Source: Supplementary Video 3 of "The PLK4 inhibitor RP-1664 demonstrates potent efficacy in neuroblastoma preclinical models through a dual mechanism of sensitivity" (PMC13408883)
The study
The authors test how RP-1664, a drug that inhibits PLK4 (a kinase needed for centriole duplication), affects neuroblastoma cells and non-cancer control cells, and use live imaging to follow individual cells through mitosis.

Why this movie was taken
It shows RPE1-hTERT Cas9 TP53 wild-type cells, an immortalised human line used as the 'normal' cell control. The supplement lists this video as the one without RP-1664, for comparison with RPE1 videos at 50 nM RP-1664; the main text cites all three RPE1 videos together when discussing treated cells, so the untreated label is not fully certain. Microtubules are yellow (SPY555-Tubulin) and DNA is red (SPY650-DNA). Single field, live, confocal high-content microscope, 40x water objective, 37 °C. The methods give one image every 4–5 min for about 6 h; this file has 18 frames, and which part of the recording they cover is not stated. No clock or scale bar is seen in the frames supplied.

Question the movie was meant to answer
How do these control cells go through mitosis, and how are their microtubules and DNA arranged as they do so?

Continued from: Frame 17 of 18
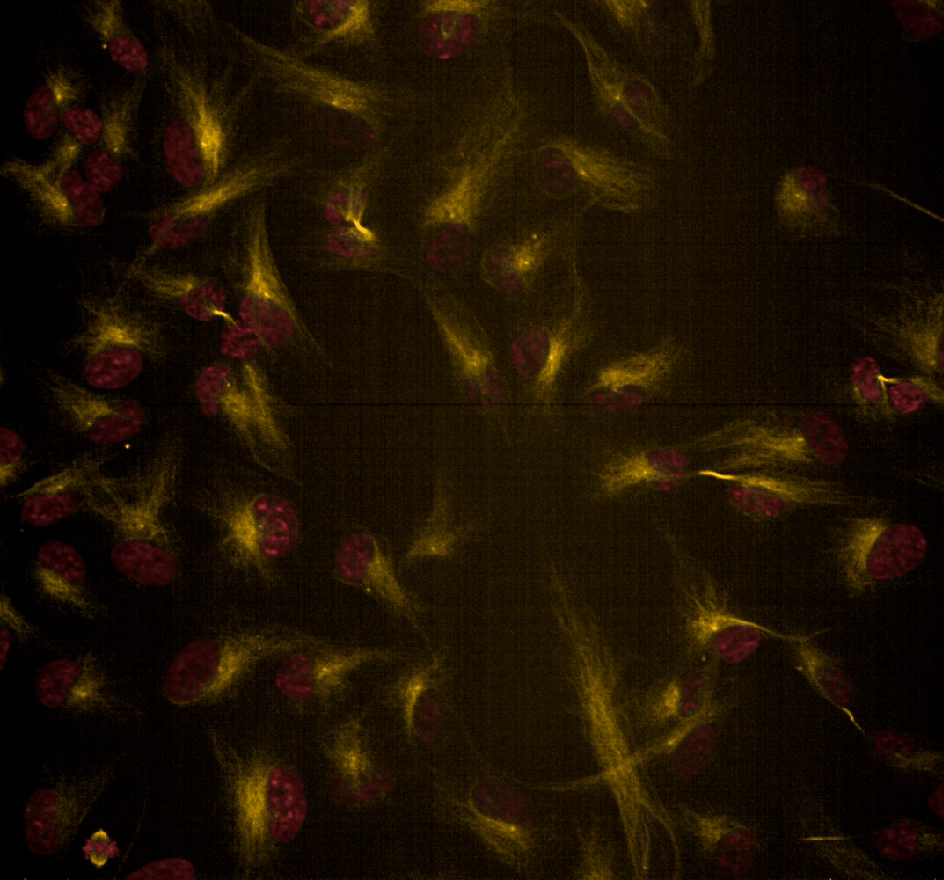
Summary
These RPE1 cells behave as an unsynchronised population that builds two-pole spindles, divides its DNA in two and returns to interphase. The last image repeats the one before, so 17 time points cover about 64–80 min at the stated 4–5 min interval. Two cells with condensed chromosomes at frame 1 were bipolar by frame 2 (4–5 min), held near-metaphase plates at frames 4–5 and had separated their sisters by frame 6 (20–25 min). A third cell probably lost its nuclear envelope between frames 3 and 4, formed a rosette at frame 5 and reached anaphase at frame 9, about 20–25 min after breakdown. In this cell and two later ones, two tubulin foci converged over the nucleus before the spindle formed.

In the first three, tubulin shifted from polar caps to a dense central bundle as the chromatids moved apart. Falling Cdk1 activity probably drives that switch. Chromatin then decondensed, and interphase-like arrays spread from the earlier dividers' daughters by frames 13–17. Daughters of older divisions drew out thinning bridges. A fourth cell built a bipolar spindle by frame 17; another, at the upper edge, showed two foci but left view unresolved.

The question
The movie answers the question partly. Four cells with resolvable spindles had two opposed tubulin caps (frames 2, 6 and 17). Three completed anaphase with two compact masses of nearly equal DNA signal and no visible lagging chromatin (frames 6–11; frame 9 is clearest). Microtubules ran in order from caps and spindle, to central bundle, to bridge and radial arrays (frames 6–17).

The limits are few cells, a short recording, and no centriole or membrane marker: two poles don't prove normal centriole number, and completed abscission is unproven. One older daughter has a two-lobed nucleus (frames 9–17) that can't be explained here. The uncertain drug label remains. Of the two companion RPE1 videos listed as treated, one shows a tripolar spindle and three-way anaphase and the other an extra tubulin focus beside a bipolar spindle. Partial PLK4 inhibition with another drug can give RPE1 cells extra centrosomes (PMC9236612). Neither feature appears in the spindles here, which favours the untreated label, but most treated spindles in those videos are also bipolar, so four cells can't confirm it.

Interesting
1. The older dividing cell's bridge alternates between arched, kinked and nearly straight (frames 1–17). Its nuclei drew slightly closer as it kinked (frame 9), then nearly doubled their spacing as it straightened. The daughters may first compress it, then pull it as they respread. The bending is clear; the cause is a guess. A membrane marker, traction imaging and laser cutting of the bridge would test it.

2. The bottom pair's bridge loses visible contact with one daughter first (frame 13) and is an isolated strand by frame 16. Another pair's bridge shrank on both sides to a dot within a few intervals (frames 6–10). These could reflect microtubule cutting before abscission, or bridges leaving the focal plane. Confidence is moderate. Z-stacks with CHMP4B and a membrane marker would separate these.

3. A small tubulin dot stays near one interphase cell (beside its main array, frames 1–17), apart from its brightest microtubule focus. It could be an inherited midbody remnant, a cilium or a separated centrosome. The dot left by the bridge in point 2 ended beside one daughter's nucleus (frames 13–17), which makes a remnant plausible. Confidence in its identity is low. Staining for MKLP1, ARL13B and centrin after imaging would identify it.

